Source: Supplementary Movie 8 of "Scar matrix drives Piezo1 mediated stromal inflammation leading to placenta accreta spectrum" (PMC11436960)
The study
The authors culture human endometrial stromal fibroblasts, isolated from patient tissue, on hydrogels imitating normal endometrium or a uterine (cesarean) scar, decidualize them with a cAMP analogue and a progestin for 4 days, and test how the matrix affects the cells and their interaction with invading trophoblasts.

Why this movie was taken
It compares live calcium signals in decidualized fibroblasts on the two matrices. Left panel, labelled Physio: flat, softer polyacrylamide gel coated with 40 µg/ml collagen I. Right panel, labelled Scar: stiffer gel with a parallel nanowrinkled surface, coated with 100 µg/ml collagen I. No drug or gene silencing is mentioned for this comparison. Green is a calcium indicator, brighter when cytosolic calcium rises; the text indicates it is the genetically encoded GCaMP6f, delivered by lentivirus, so resting brightness may also differ with expression. Widefield fluorescence, about 1 frame per second; the printed clock runs from 0 to 180 s. No scale bar is given.

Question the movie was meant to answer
How does calcium activity in individual cells behave over time on each matrix, and does it differ between the two?

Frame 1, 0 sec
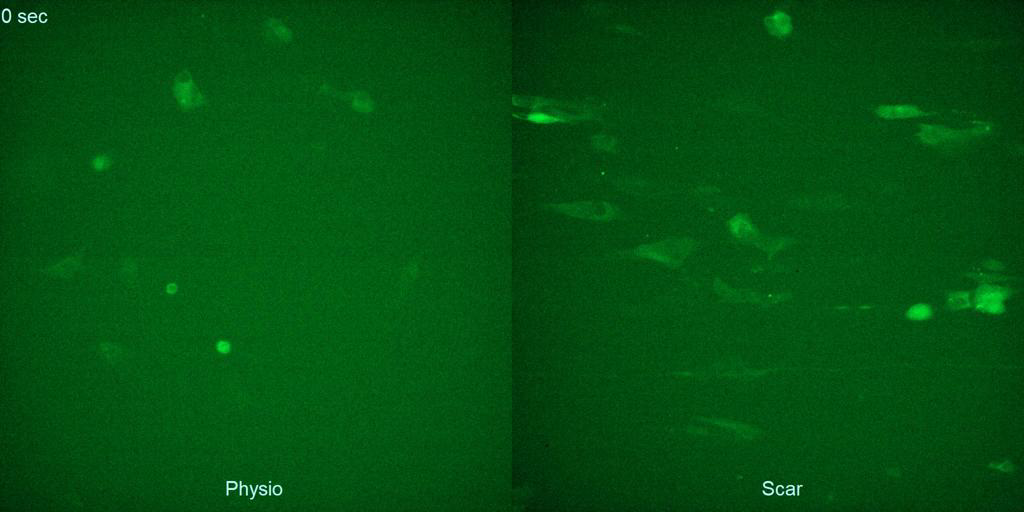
These are human endometrial stromal fibroblasts driven by a cAMP analogue and a progestin toward decidual cells, the secretory cells that receive and restrain invading trophoblasts. In fibroblasts generally, pumps keep cytosolic calcium near 100 nM. Brief release from the ER through IP3 receptors, or entry through store-operated or stretch-sensitive channels, raises it for seconds to tens of seconds, affecting contraction, secretion and transcription. GCaMP6f brightens when calcium binds its calmodulin domain, and one frame per second should follow such transients. The experiment asks whether a scar-like matrix, probably acting through integrins and actomyosin tension, changes this signalling; stiffness, wrinkles and collagen dose all differ together.

At time zero, many Scar cells are spindle-shaped and share one axis, with thin processes along it, as expected if the wrinkles guide their adhesions. Physio cells show no common orientation; most visible ones are faint, and a few are small, round and bright, possibly poorly attached or dying. More indicator-positive cells are visible on Scar, several of them bright, including a rounded cell beside a bright cluster. A single frame cannot separate high calcium from high GCaMP expression or a thicker, rounded cell body; only changes within each cell will reveal signalling.

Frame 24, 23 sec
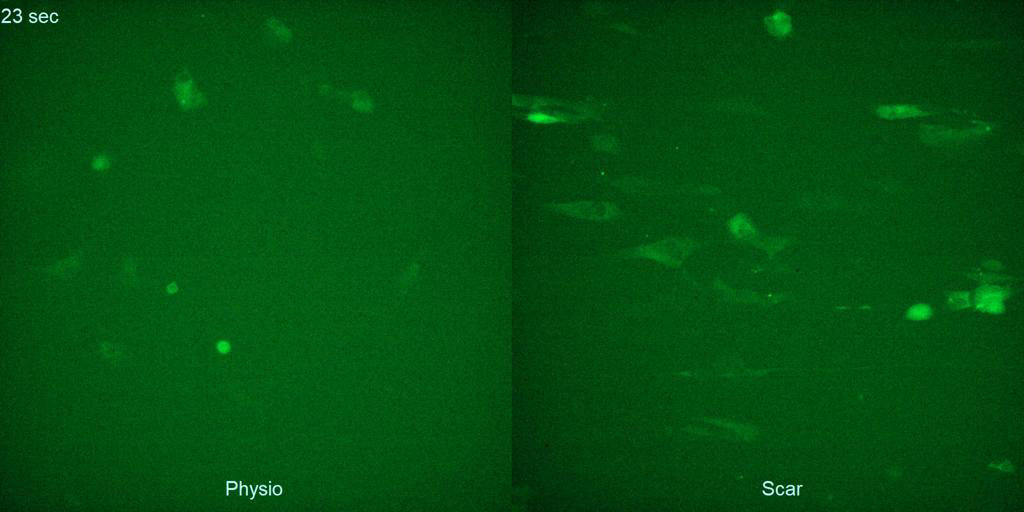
One spindle-shaped fibroblast on Scar, lying along the wrinkle axis just above the bright cluster, fires a calcium transient. Its GCaMP signal is near baseline at 12 s, clearly raised along the cell body and tapered ends at 15 s, still raised at 19 s, and nearly back by 23 s. The cell keeps its place and outline, so movement or thickening is an unlikely cause. The rapid rise probably reflects ER release through IP3 receptors, with or without entry through membrane channels. Its fall over a few seconds fits SERCA and plasma-membrane pumps clearing the calcium.

The cluster cells beside it, which are brighter at rest, do not visibly follow, so there is no sign of a wave spreading between cells. Their steady glow more likely reflects indicator level or cell thickness than active signalling. Physio cells show no clear transient so far, but one event on Scar, with more indicator-positive cells to observe there, cannot establish a matrix difference.

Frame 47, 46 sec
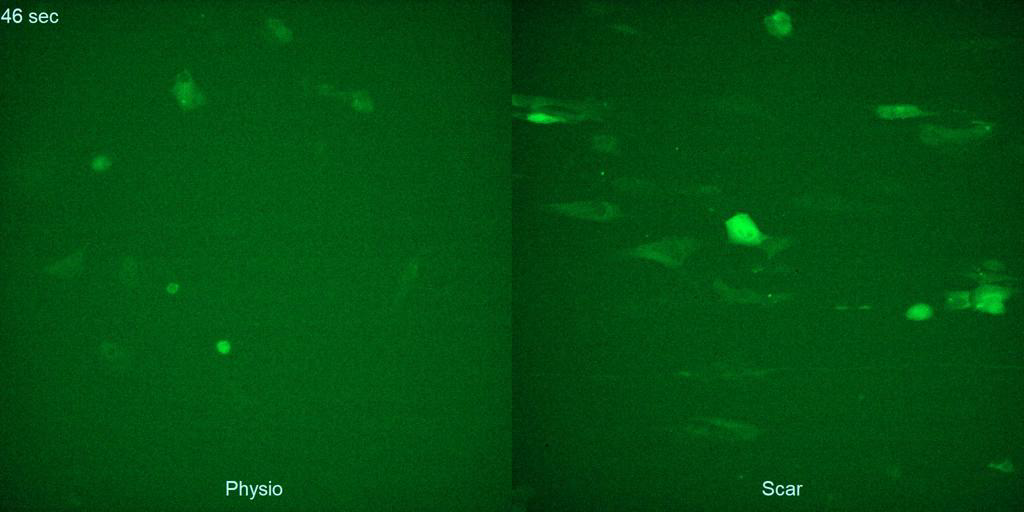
A second fibroblast on Scar, a compact polygonal cell in the middle of the field, raises its calcium to a peak at 46 s. Its GCaMP signal leaves baseline at about 40 s, has gained roughly a quarter of its final rise by 42 s and half by 43 s, then lights the whole cell body. The cell stays in place, so this is a calcium rise rather than movement, and its faint edges now stand out because the indicator there is lit too. GCaMP6f itself responds in well under a second (PMC5138832), so the smooth climb over about five seconds belongs to the cell. It would fit IP3 receptors recruiting one another as calcium builds up, though slow channel entry could produce the same ramp.

The dimmer fibroblast touching it does not brighten, so calcium has not visibly spread through that contact. A thin process reaching in from the field edge, beside the steadily bright cell there, flickers up at 41-43 s; it is too small a piece of cell to say more. The first cell to fire shows no second transient here. These events therefore look cell-autonomous and unsynchronised, as expected of spontaneous activity. Physio cells still show no clear transient.

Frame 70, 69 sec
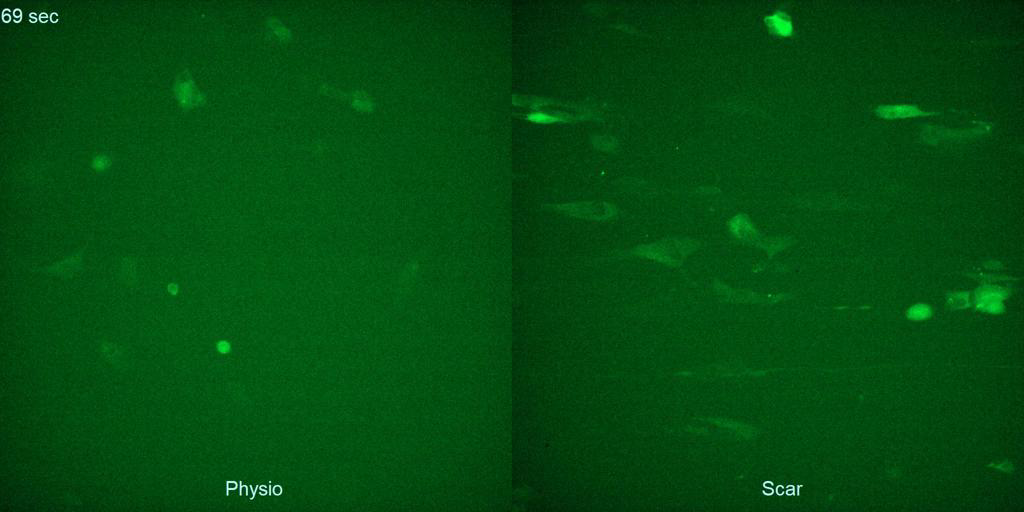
Calcium activity on Scar now involves three more sites, each firing at its own time, while the polygonal cell recovers by about 53 s. A faint, elongated cell near the polygonal one shows two calcium fronts rather than one. GCaMP brightens at its far end at 49-50 s and the signal creeps toward the middle, fading by 56 s. From 57 s the end nearer the polygonal cell lights separately, peaks at 59-60 s and spreads back toward the far end, fading by 67 s. Either one cell releases calcium from two sites in turn, perhaps with IP3 receptors relaying each front, or two overlapping cells fire one after the other. Neither front is continuous with the polygonal cell.

A tapered, spindle-shaped cell along the wrinkle axis rises from 57 s, peaks at 62 s and nearly recovers by 69 s, staying above half its peak for about 8 s, twice as long as the first cell to fire. The cell beside it stays dim.

The rounded structure at the field edge fires twice: one lobe brightens at 55-60 s, then a larger central part jumps up at 69 s. The sharp border of the lit part suggests separate compartments, such as blebs or several rounded cells packed together. Physio cells remain steady, so the contrast is growing.

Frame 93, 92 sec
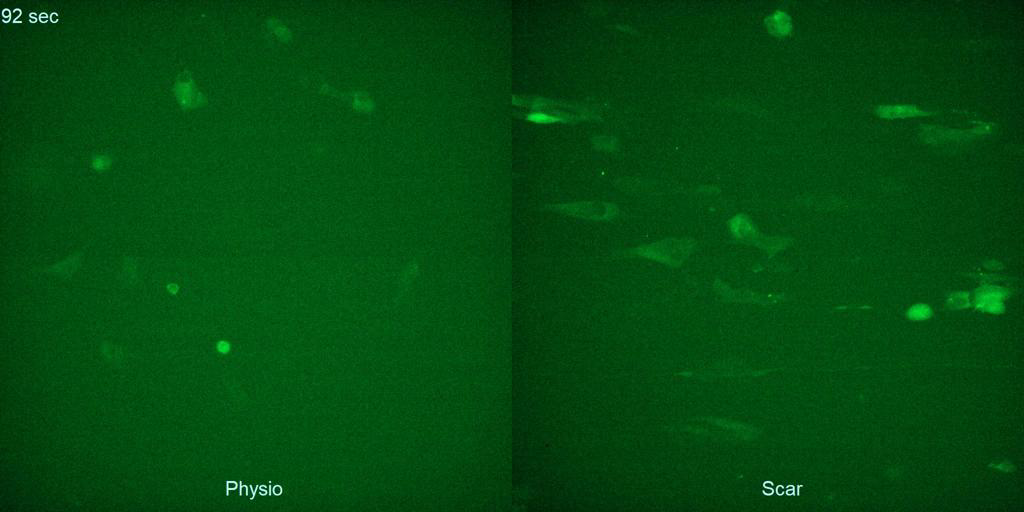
The spindle-shaped fibroblast on Scar just above the bright cluster, the first cell to fire, now fires again 56 s after its first transient. Its GCaMP signal is at baseline at 69 s, peaks along the whole cell at 73 s and has recovered by about 78 s. This time the rise shows about a second earlier at the tapered end nearest the field edge than in the body, whereas the first transient rose almost everywhere at once; release may have started at that tip. The peak height and the half-width, about 4 s, match the first event, which suggests the same release and clearance machinery, and the quiet gap probably includes ER refilling and recovery of IP3 receptors. Two events cannot show a regular rhythm, but they do show that this cell can recover and respond again, which argues against terminal calcium overload. The adjoining cluster again stays steady.

The central part of the rounded edge structure peaks at 70-71 s and is back by about 75 s, so its rise was also transient and as brief as the spindle cell's. No new event appears on Scar from 80 to 92 s, showing that activity there is intermittent. Physio cells still show no transient.

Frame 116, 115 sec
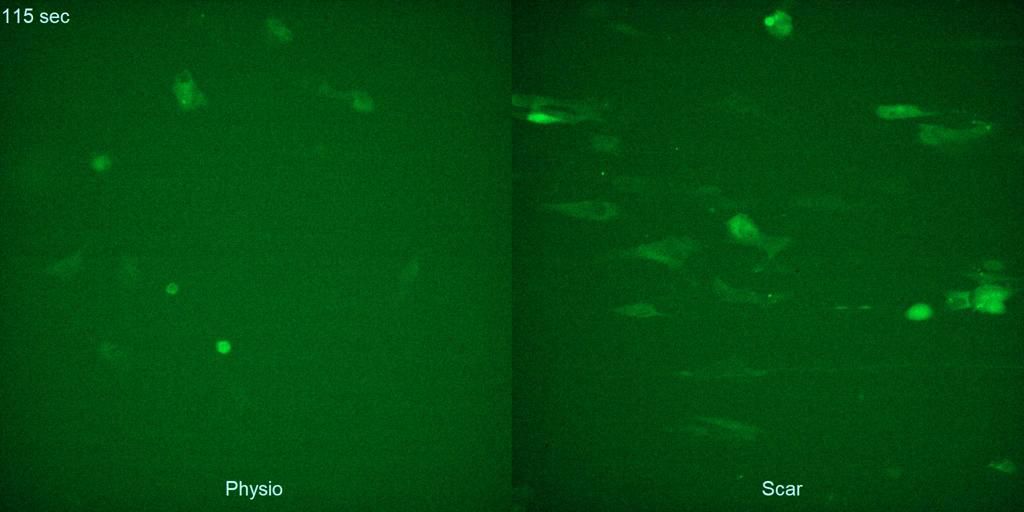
A fibroblast on Scar carries a calcium wave along its length, clearer than the earlier fronts in the faint cell. GCaMP starts rising at the tapered end at about 95 s and peaks there at 101 s; the middle peaks at 104 s and the broad end at 108 s. The tip has largely dimmed by 107 s while the broad end is still near its maximum, and the cell is nearly back to baseline by 115 s. Release therefore probably starts at the tip and passes between IP3 receptor clusters over about 7 s while pumps clear calcium behind it. The tapered cell beside it does not respond.

The polygonal cell fires again, peaking at 109 s, 63 s after its first peak and with the same height and duration; its touching neighbour again stays dim. A spindle-shaped cell nearly invisible at rest fires at 111-118 s, peaking at 113 s, so weak resting signal need not hide a transient. That makes the continued quiet on Physio more convincing.

At 115 s a small round bud on the rounded edge structure brightens within one second, while the rest stays dim. Its sharp outline fits a bleb or a separate small cell whose calcium suddenly rises; the bud was faintly visible beforehand, so it did not simply form now.

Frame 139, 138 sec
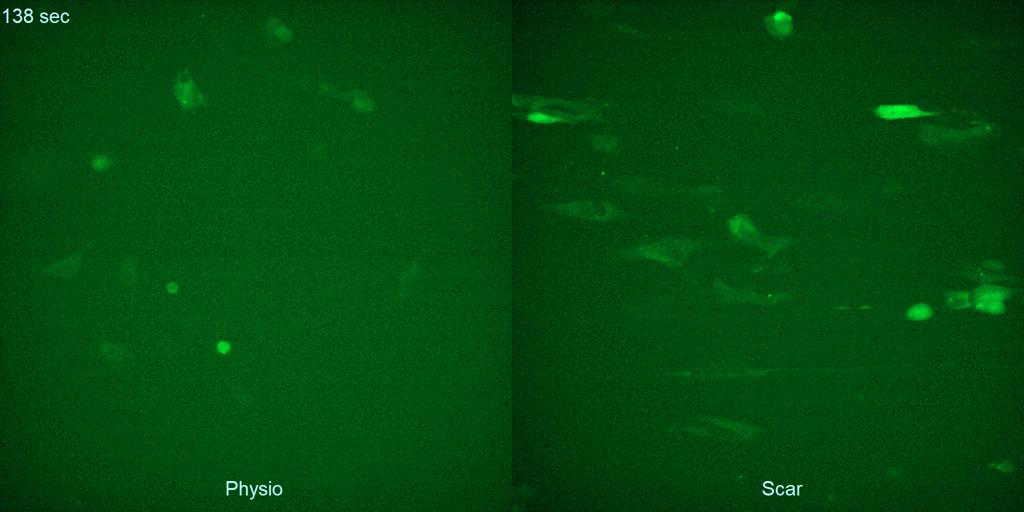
Two Scar fibroblasts repeat their transients. The spindle-shaped cell above the bright cluster fires a third time, rising from 126 s, peaking at 129 s and back by 134 s. Its three peaks are 56 s apart each time, so a regular rhythm is becoming likely, probably set by ER refilling and IP3-receptor recovery. The tapered fibroblast that fired at 62 s rises again from 130 s and peaks at 134 s, 72 s after its first peak and just as high. The dim cell beside it, which carried the earlier wave, stays quiet, as it did the first time; contact or closeness does not pass the signal on visibly.

A thin, barely labelled cell alongside the steadily bright cell at the opposite edge carries a slow wave. GCaMP lights its far tip at 124-127 s, moves along the cell to peak nearer the bright cell at 133 s and is gone by 138 s. The bright cell does not change, so its glow probably reflects indicator level more than calcium.

In the rounded edge structure the bud fades slowly over about 13 s, the lobe that lit at 57 s fires again at 127 s, and another part brightens at 138 s. Each part has its own sharp border and timing, which favours separate blebs or packed cells over one cell with a moving release site. Physio cells still show no transient.

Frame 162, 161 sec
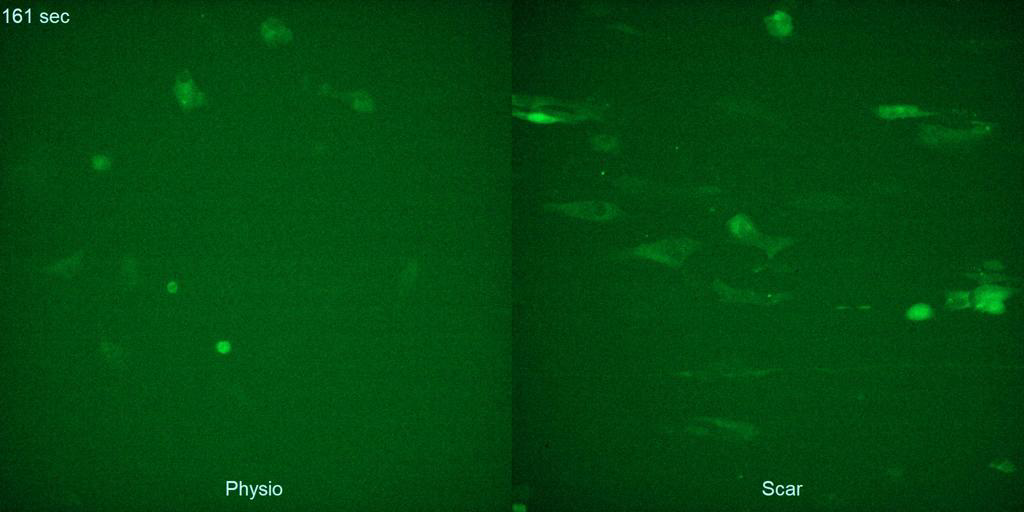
The tapered fibroblast on Scar clears its calcium. Its GCaMP signal is still about two-thirds of peak at 138 s, about a fifth at 142 s and at rest by 147 s, with the outline unchanged. It stays above half its peak for about 8 s, as in its first transient, against about 4 s for the spindle cell above the cluster. Duration therefore looks like a stable property of each cell, probably its balance of release and pumping, on the same matrix. One part of the rounded edge structure stays bright until about 144 s, then fades.

Most of Scar is then quiet, including the polygonal cell and the first cell to fire; at their earlier intervals, neither was due before 161 s. A cell cut off by the field's corner rises from 154 s, peaks at 159 s and has lost nearly half its rise by 161 s. A process at the same edge, beside the steadily bright cell, lights at 159-161 s.

On Physio, one cell near the field edge starts to brighten at 160 s and is clearly brighter at 161 s, with a side that was almost invisible at rest now lit. This is the first calcium rise seen there; whether it recovers like a transient needs later frames. The other Physio cells stay steady.

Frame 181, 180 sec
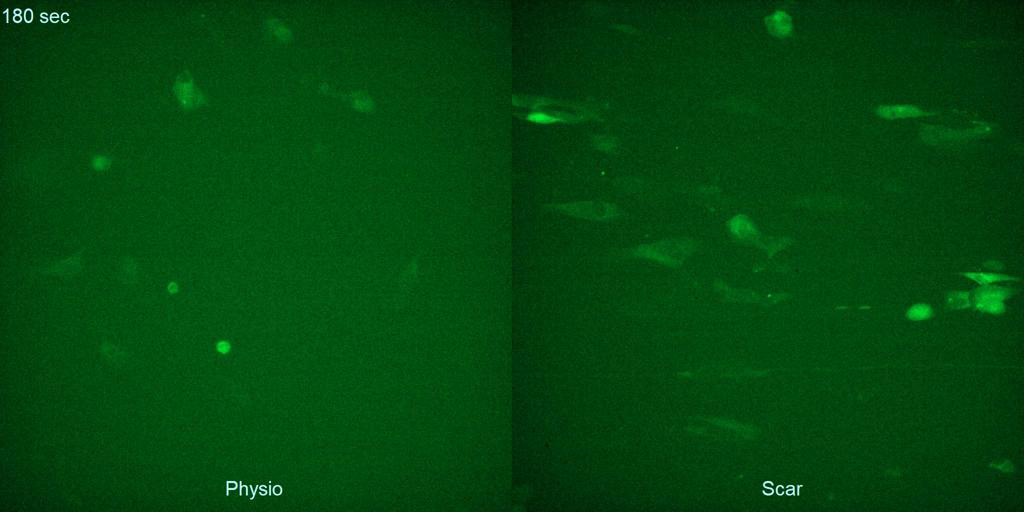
Two Scar fibroblasts repeat their calcium transients, each on its own schedule. The polygonal cell rises from 167 s, peaks throughout its body at 172 s and has largely recovered by 178 s. This third peak comes 63 s after the second, the same interval as before, while its touching neighbour again stays dim. The spindle cell above the cluster begins its fourth, first at the tip nearest the field edge at 176-177 s, then through the body, still rising at 180 s. Its half-rise comes about 51 s after that of its third, against 56 s for the two earlier intervals, so this rhythm is less exact than it looked. Store refilling and IP3-receptor recovery probably set a minimum wait, with chance triggering adding variation.

On Physio, the cell near the field edge peaks at 162-163 s at more than twice its resting signal and is back by 168 s, with its outline as before. This recovery confirms a single transient, about as brief as the spindle cell's on Scar. Physio is therefore not silent, but visible activity is more frequent and recurrent on Scar. Several Physio cells rest as bright as Scar cells that fired, so faintness alone is unlikely to hide similar events. Fewer Physio cells and one field per matrix still leave the size and cause of that difference open.

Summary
Decidualizing fibroblasts hold cytosolic calcium low with pumps, and brief release, probably from the ER through IP3 receptors, raises it until pumps clear it. On Scar, about ten GCaMP6f-expressing cells fired such transients in place, unsynchronised with their neighbours. The spindle cell above the bright cluster peaked at 17, 73 and 129 s and was firing again at 180 s. The polygonal cell peaked at 46, 109 and 172 s, and the tapered cell at 62 and 134 s. The tapered cell stayed above half its peak for about 8 s each time and the spindle cell for about 4 s, so duration differs between cells but repeats within one. One fibroblast carried a wave from its tapered end to its broad end at 101-108 s, and a thin cell at the opposite edge carried a slower one at 124-137 s. A faint cell, or two overlapping ones, showed two successive fronts at 49-67 s. Parts of the rounded edge structure fired separately, probably as blebs or packed cells. On Physio, one cell fired once, peaking at 162-163 s. Recovery and repetition on Scar indicate working stores and pumps rather than terminal calcium overload.

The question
The movie answers this partly. On Scar, individual fibroblasts fire intermittently, and three clear single cells repeat, 50-72 s apart: the spindle, polygonal and tapered cells. Comparing 0 or 92 s with 46, 62, 109, 134 and 180 s shows different cells lit each time. In all, about twenty transients occur among roughly 28 resting signals on Scar, and one among about 12 on Physio. Visible activity is therefore greater on Scar, both in the share of cells firing and in how often they repeat. Fainter indicator is unlikely to explain this alone, since Scar cells with weak resting signal still fired visibly. There is, however, one field per matrix, touching cells cannot be counted exactly, and stiffness, wrinkles and collagen dose differ together, so neither effect size nor cause is established. The direction agrees with rat skin myofibroblasts, whose commonest calcium oscillation period shortened from 84 to 65 s as silicone stiffened from 5 to 50 kPa (PMC3653915).

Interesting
1. Three Scar cells repeat, each on its own schedule: 63 s twice in the polygonal cell, 56, 56 and about 51 s in the spindle cell, and 72 s once in the tapered cell. A refractory period set by ER refilling and IP3-receptor recovery could pace them. Endometrial mesenchymal stem cells have releasable ER stores and store-operated entry (PMC8998223), so the parts probably exist here. I am confident of the repeats, but not of the mechanism. Longer recordings with partial SERCA inhibition, IP3-receptor block or calcium-free medium would test this.

2. Calcium travels along elongated cells from one end, most clearly from a tapered tip (101 s) to the broad end (108 s); the spindle cell's later transients also lead from one tip. Adhesions or stretch-sensitive channels at the tip could start release. I am confident of the direction, but unsure of the trigger. Faster imaging with an adhesion marker, plus Piezo1 or myosin inhibition, would test this.

3. The polygonal cell's touching neighbour stays dim through three transients. Decidualizing stromal cells express connexin 43 (PMC8237507), so coupling may be weak here, or the messenger passed may be subthreshold. I am confident there is no visible response, but low indicator or mere overlap could explain it. Dye transfer, connexin staining and an ionomycin check of indicator responsiveness would separate these.

